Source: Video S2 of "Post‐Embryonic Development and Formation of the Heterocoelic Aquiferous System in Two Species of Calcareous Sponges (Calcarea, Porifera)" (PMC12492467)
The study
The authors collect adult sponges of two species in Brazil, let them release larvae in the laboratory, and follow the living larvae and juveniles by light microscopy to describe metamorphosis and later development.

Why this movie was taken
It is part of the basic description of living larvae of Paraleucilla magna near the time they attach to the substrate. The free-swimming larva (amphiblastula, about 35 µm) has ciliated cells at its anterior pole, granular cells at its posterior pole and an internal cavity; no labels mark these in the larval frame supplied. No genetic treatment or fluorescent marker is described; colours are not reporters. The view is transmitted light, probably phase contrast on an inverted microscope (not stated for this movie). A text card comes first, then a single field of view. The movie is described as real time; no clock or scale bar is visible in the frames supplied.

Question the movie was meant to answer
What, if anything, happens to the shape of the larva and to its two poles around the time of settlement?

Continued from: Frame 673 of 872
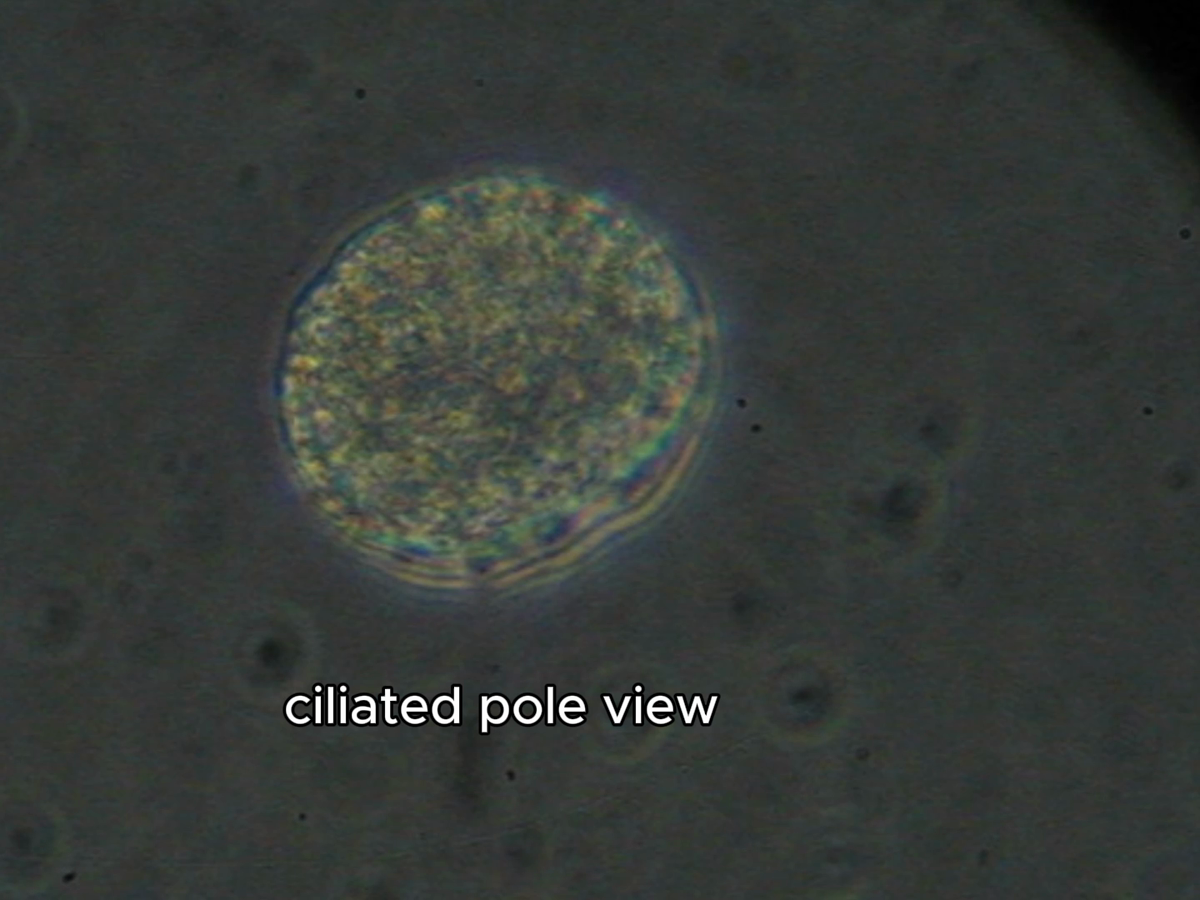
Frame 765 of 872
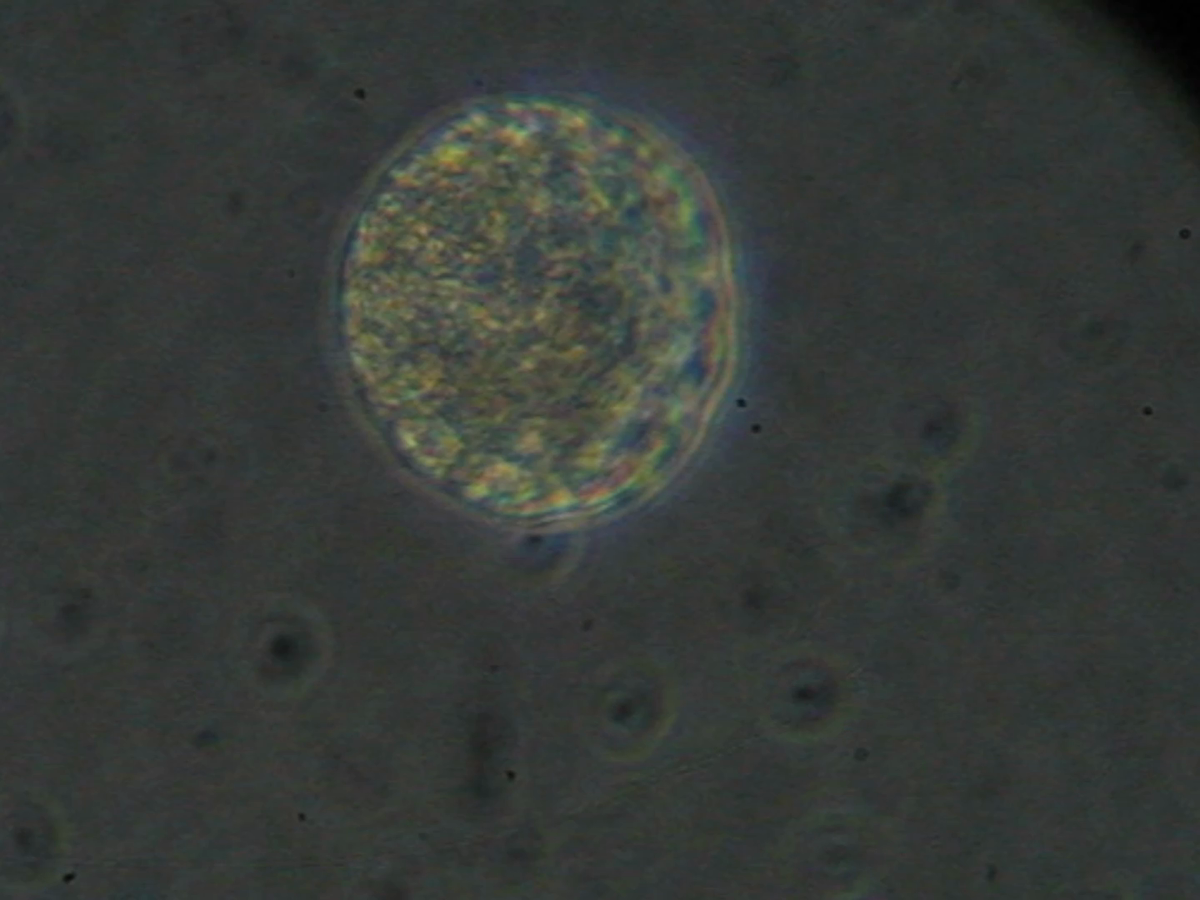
The larva's folded ciliated pole is now named "Haeckel's gastrula" by the authors. Haeckel likened such an infolded sponge larva to the two-layered gastrula of other animals. The comparison fits the shape here, but whether sponge cell layers match animal germ layers remains controversial (PMC4021757) and this movie cannot decide it.

The footage is held through most of this interval, so the stillness is not settlement. When it resumes, the larva swivels by roughly a tenth of a turn and moves about a fifth of its diameter, while the nearest particle drifts under 3% and farther ones hardly at all. Surviving ciliary beat is the likely drive, and firm attachment remains unsupported.

It probably tips too: the scalloped border turns with the body and broadens into coarse, rounded units around finer texture, with the dark shadow lying beside it. This supports larger granular cells framing a sunken field of small ciliated cells, although borders are unresolved. The broader band need not mean granular-cell spreading.

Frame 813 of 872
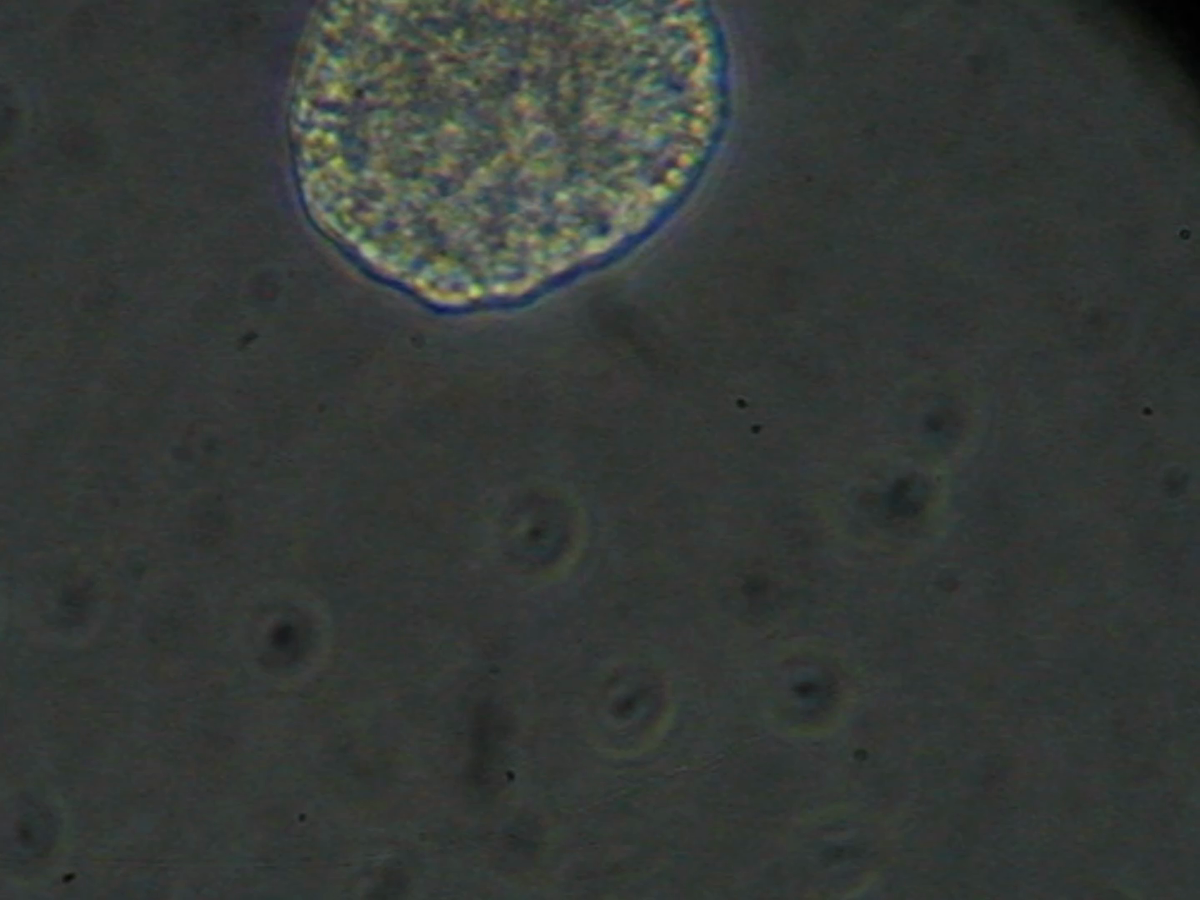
The larva is still swimming and makes its largest excursion so far, carrying its near edge about half a body diameter past the almost stationary debris until part of the body leaves view. Some of that shift comes from changing tilt, and the advance briefly reverses midway, but it is clearly not attached. Cilia still outside the fold are the likely motor.

The larva first tips out of its face-on view. Its round outline shortens within a few frames, the diffuse central shadow narrows into a dark oval band, and a flattened, stepped side comes into profile parallel to that band, opposite a smoothly convex one. This is probably the ciliated face with its hollow or flattened cavity turned edge-on, which supports a lasting fold rather than fresh infolding. Within a few more images the outline is round again, so the larva tips straight on through this profile. The scalloped border loses definition on the way, so those possible large cells cannot be followed.

A fast spin follows: granules smear into arcs around an off-centre point, then into near-parallel streaks, and finally sharpen as turning slows. The visible edge ends in a blunt corner beside a slightly hollow flank, perhaps the cup's rim, but the cut-off view prevents identifying the poles or judging granular-cell spreading.

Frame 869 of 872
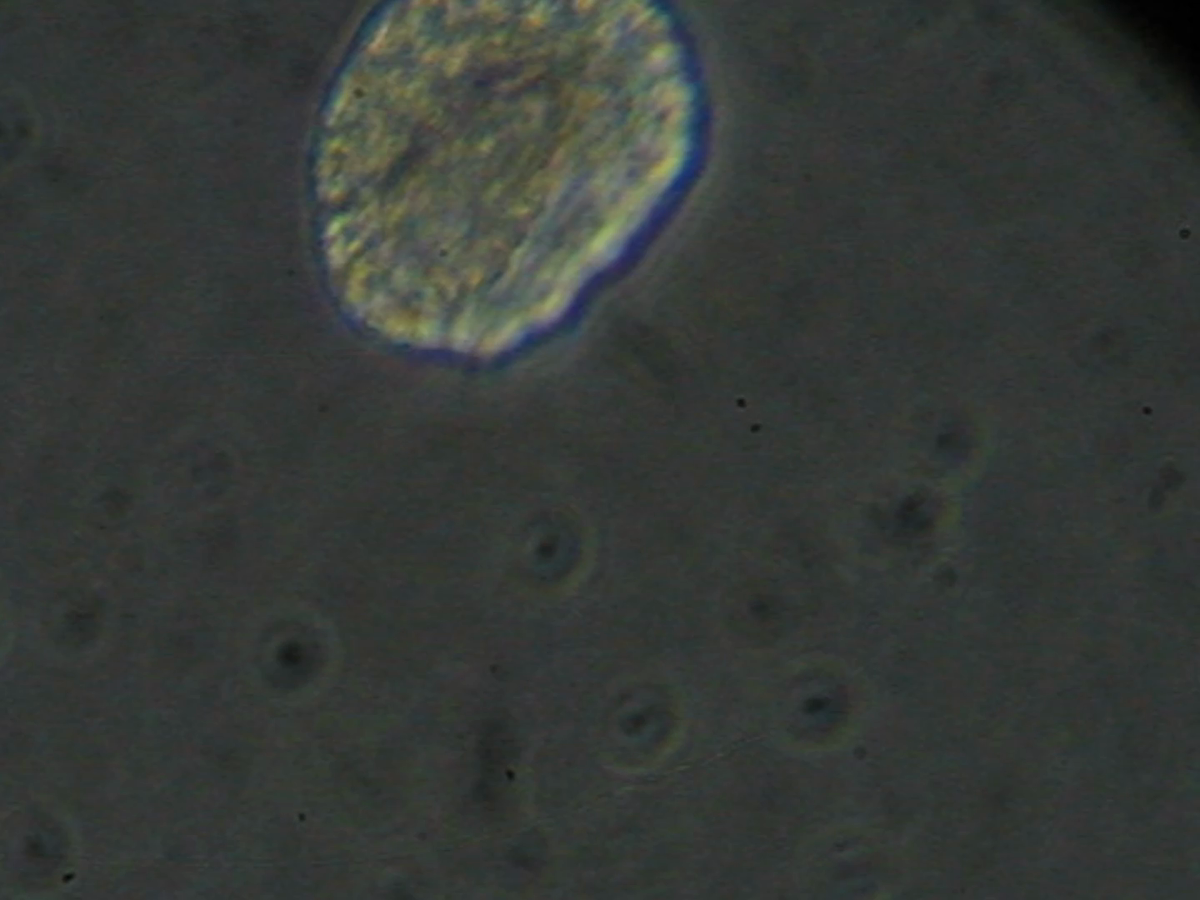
The larva ends the sequence still unattached, with its ciliated pole probably still folded. It advances back into view by about a seventh of its width, retreats, then advances again, and it also jerks from side to side by several per cent of its length between images. The debris moves much less, so residual ciliary beat is the likely motor. Granules smear in changing directions, sometimes with the outline blurred as well, which fits these whole-body jerks; when the streaks run along a flank that stays sharp, rolling around the pole-to-pole axis is also possible. The body hardly turns in the viewing plane, and the hollow flank keeps its direction.

That flank, which I could not identify last time, now looks like the ciliated face: it straightens and keeps a shallow dip. In the final image alone, a pale, finely streaked band lines it, with coarser granules behind. A distinct ciliated layer would look like this, but so would motion blur or a tilted lip, and one image cannot decide.

The change is abrupt, so tilting explains it better than new infolding. The movie therefore supports a lasting anterior fold before firm attachment, but shows neither its onset, measurable deepening, nor granular cells spreading over it.

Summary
The amphiblastula of *Paraleucilla magna* joins a ciliated swimming half to a granular half around a cavity. In other calcaronean sponges, the ciliated cells move inside at settlement and the granular cells form the outer covering (PMC3495037 for the granular cells). This larva already has an indented ciliated face when first examined (frame 283), and the authors label it as invaginating by 315. It then spins through most of a full turn and drifts with the fold in place (365–423), its granules smearing into arcs around a shifting centre (377), probably driven by residual ciliary beat. It tips to show its posterior pole (521), returns to a flattened, dipped profile (543–569), and turns the fold obliquely and then face-on (583–673), when a dark trough becomes a diffuse shadow. During its largest excursion, complete by 813, a stepped face passes briefly through profile (783). At 869 a shallowly dipped face is again in profile. Most outline changes are therefore probably tilt, focus or both. Attachment, progressive deepening and granular-cell spreading were not visible. The long holds under the posterior-pole and ciliated-pole labels are not settlement.

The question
Partly. The ciliated pole is flattened and indented while the larva is still free, best seen in profile at frames 335–357, 397 and 569, and obliquely at 583 and 635. An unfolded larva in the authors' swimming movie keeps a convex oval outline from every angle it shows, so the dip is not simply the normal shape. The opposite pole stays convex whenever its profile can be judged, with no visible spreading; its end-on view at 521 cannot test this. In the authors' separate time-lapse, granular cells spread on the substrate in the first minutes after settlement, a stage this movie does not reach. Pole identity rests mainly on the authors' labels. The movie does not show the fold begin or measurably deepen, because tilt and focus keep changing. Nor does it show settlement, so "moments before" comes from the opening card (151). A fixed-focus recording from unfolded larva to attachment would close the gap.

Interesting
First, the larva still spins and travels with its ciliated pole folded (377, 423, 813). Unfolded larvae also circle end over end, so the fold need not cause the spinning; rather, folding may not stop the cilia, perhaps because those on the rim stay exposed. The nearest debris particle drifts several times farther than more distant ones as the larva moves (635–673), which suggests a local flow rather than stage movement. I am confident of the motion, less so of its motor. High-speed imaging of cilia with tracer beads would separate beating from current.

Second, a dark band parallels the indented face in profile and turns with it (399, 569, 783), becoming a diffuse shadow face-on (673). It could be a cavity flattened by the bent sheet, or overlapping cells. My confidence is moderate; confocal sections with membrane and nuclear dyes would decide.

Third, a scalloped border of coarse units appears beside finer texture face-on (673, 765). Large granular cells may frame the ciliated field and later lead its overgrowth. My confidence is low, because cell borders are unresolved and defocus fringes could mimic them. Labelling cilia and membranes, then tracking marked rim cells through attachment, would test this.

